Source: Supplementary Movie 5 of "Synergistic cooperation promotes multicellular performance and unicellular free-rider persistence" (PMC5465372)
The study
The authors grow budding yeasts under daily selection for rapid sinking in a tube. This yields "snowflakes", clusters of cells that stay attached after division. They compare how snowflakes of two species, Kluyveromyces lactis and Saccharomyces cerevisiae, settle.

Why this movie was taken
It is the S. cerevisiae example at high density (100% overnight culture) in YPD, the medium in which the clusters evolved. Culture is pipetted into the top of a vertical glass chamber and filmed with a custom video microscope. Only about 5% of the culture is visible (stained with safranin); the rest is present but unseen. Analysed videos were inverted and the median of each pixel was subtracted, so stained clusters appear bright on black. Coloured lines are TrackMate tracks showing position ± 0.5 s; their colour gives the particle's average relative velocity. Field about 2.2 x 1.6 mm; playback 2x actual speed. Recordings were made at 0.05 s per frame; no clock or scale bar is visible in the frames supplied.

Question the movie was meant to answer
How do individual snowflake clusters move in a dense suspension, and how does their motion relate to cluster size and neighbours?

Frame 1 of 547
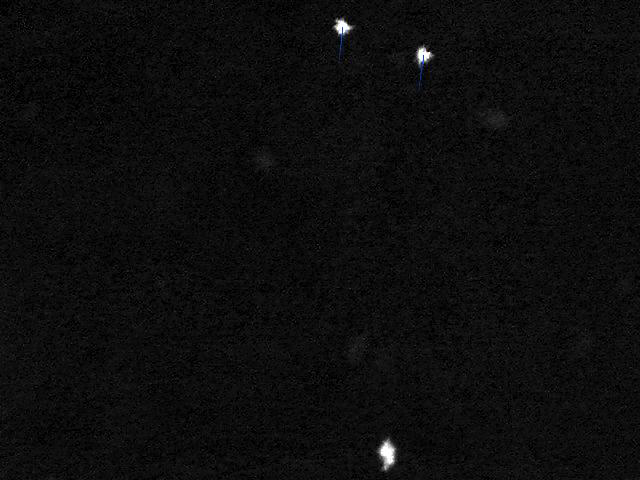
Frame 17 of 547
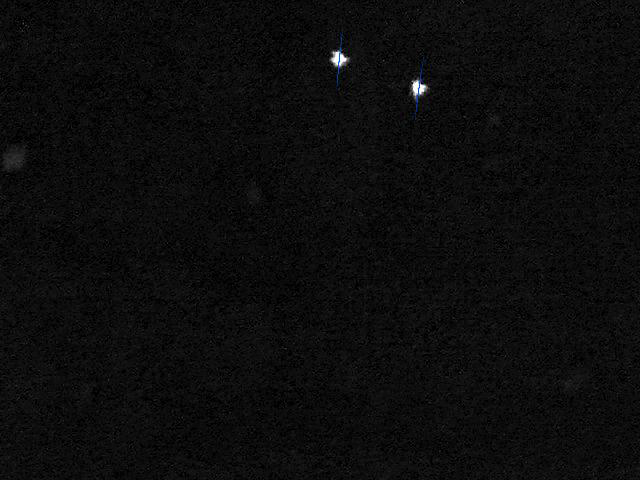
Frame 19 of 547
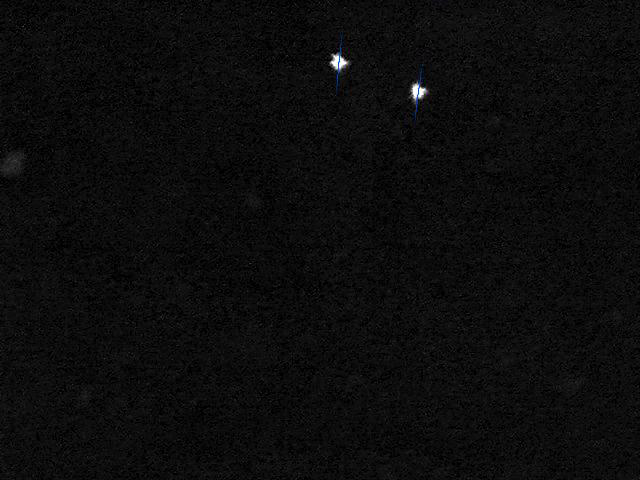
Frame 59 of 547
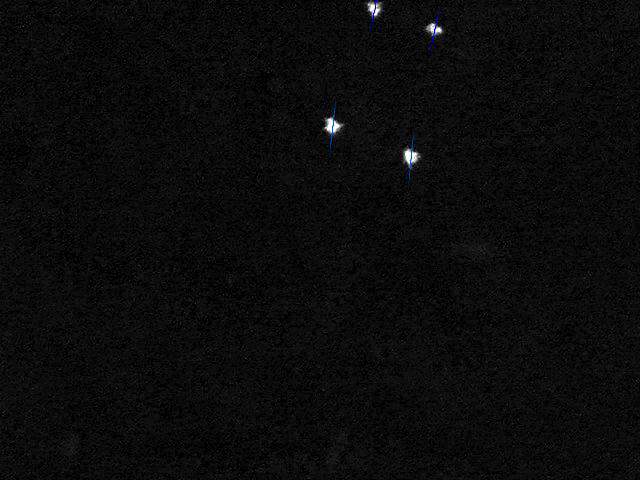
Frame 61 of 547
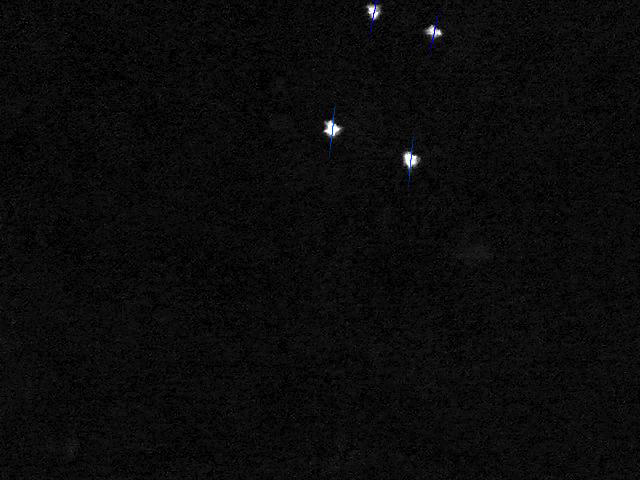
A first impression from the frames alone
Arrival order is inverted: later arrivals tend to be faster. Seen: early sharp clusters sink at about 0.09-0.11 mm/s. Later entrants reach about 0.14, then 0.18, and the last group includes several at 0.19-0.22, while more faint clusters also appear. Established: if clusters released together at the top settle independently, the fastest pass a given level first and later arrivals should be slower. Inference: the later material is probably carried down by a dense, crowded patch (collective convection of the unseen 95%), or it was released later or with residual pipetting flow. The notes describe faster groups arriving but do not draw out this reversal. If real, a cluster's place in the falling crowd could matter to sinking selection as well as its own size. Slow clusters also enter late, so this is a trend in the fastest arrivals and not a uniform shift.

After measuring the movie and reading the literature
Later-arriving yeast clusters only weakly faster
In one movie the fastest sinking yeast clusters tend to enter late, but across 27 clusters the trend is weak and mixed up with where they enter and how large they are, and all tracked clusters also drift sideways, which hints that the liquid itself is moving.

The tests that would settle this cannot be run: there are no tracer beads, no time since pipetting, no measure of the unstained clusters and no second S. cerevisiae movie. Cause and mechanism are therefore untested.

The first reader saw that snowflakes entering late sink faster than early ones. Of 27 clusters entering from above, median speed rises from 0.105 to 0.188 mm/s over the four quarters, and the seven fastest entered late on average (p = 0.049). But the rank correlation with time is 0.35 (p = 0.077), and 0.28-0.38 with other thresholds, never significant. Entry position and projected size predict speed better. A large cluster leaving at frame 1 was also fast, about 0.17 mm/s, so the slow early clusters were not the head of the fall.

The inference has a gap too. Fast clusters should arrive first only if all start at one height and time. Here a volume of culture was pipetted on top of medium and the movie is an excerpt, so no order is predicted and a reversal does not show convection.

There is some evidence that the liquid moves. All 29 tracked clusters drift left, with drift from 0.12 to 0.97 of sinking speed and changing with time, so a tilted camera cannot be the whole cause. Defocused clusters in the left third are faster in frames 402-547 (about 0.18 mm/s) than in frames 67-200 (about 0.12), also under wider masks. I infer a flow that differs across the field. Several results weaken this. The left-side rise dips at frames 335-401. Only 7 of 16 clusters drift faster in the second half of their own track. Drift by itself correlates with sinking speed, so partial tilt remains possible. After frame 400, 6 of 7 clusters slow down. Neighbour count predicts nothing, and one slow cluster sinks beside fast ones.

None of three K. lactis movies shows a significant rise; one has too few entrants to tell.

The paper plots mean speed and the effects of size and neighbours, with neighbours slightly slowing S. cerevisiae. I found nothing there on entry time or fluid motion. The nearest work I opened shows clustered ash outpacing larger lone particles. What remains new is a weak, confounded trend in one movie; its use is a caution that speeds in this chamber may include motion of the liquid.

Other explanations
Rivals 1 and 2 are possible sources of the flow, rival 3 replaces it.
1. Collective convection of the unseen 95% (first reader): about 30%. For: faster faint and sharp clusters at left late on, where faint signal also rises. Against: unseen density not measured; no effect of sharp neighbours; clusters slow after frame 400; the paper's average neighbour effect in S. cerevisiae is negative.
2. Flow left from pipetting, tubing or temperature: about 30%. For: culture is pipetted in at the top. Against: the protocol waits over 1 min after flexing; no tracer test either way.
3. Size and chance, with a tilted view and no important flow: about 35%. For: area predicts speed; the time trend is not significant; drift correlates with sinking speed. Against: variable drift-to-sinking ratio.
4. Simultaneous release from one height with independent settling: under 5%. Entrants at frames 505-525 span 0.115-0.274 mm/s. But culture added as a volume removes the fast-first prediction, so its failure is not evidence for convection.
5. Processing artefact: under 5%. Overlap with a defocused cluster inflates the size of at least one late fast object.

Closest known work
Nearest opened: PMC12823729 (passages), falling volcanic ash: smaller particles in clusters can sink faster than larger unclustered ones, with particle-driven convection. Same: crowd place can outweigh size. Differs: ash in air, no arrival-order test. Left as new here: only an unreplicated, non-significant entry-time trend in snowflake yeast.
PMC5206740 (opened, passages): ash settling together falls up to 4 times faster than alone.
PMC10846949 (opened, passages): convection up to 0.054 mm/s biases phytoplankton settling columns; a background-flow parallel, but it slows apparent sinking.
PMC5465372 (source, opened): size and neighbour effects, not time.
PMC12180493 (not opened, title and opening only): metabolically driven flows around large yeast clusters.
The source's ref. 36 was not found or read.

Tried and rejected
Each cluster speeds up with time: rejected. Each cluster drifts faster with time: rejected, 7 of 16. Steady strengthening of left-side flow: rejected, it dips at frames 335-401. Sharp neighbours as driver: no relation. Camera tilt as sole cause of drift: rejected, but partial tilt remains possible. Left-only entry trend: rho 0.49, p = 0.048, 17 clusters at x<320, but 0.07-0.32 in the left third at other thresholds. Similar speeds of pairs within 0.25 mm: few pairs, one long-lived pair probably dominates, not used. First correlation-velocity table was coarse; the first time bin in checks is unreliable.

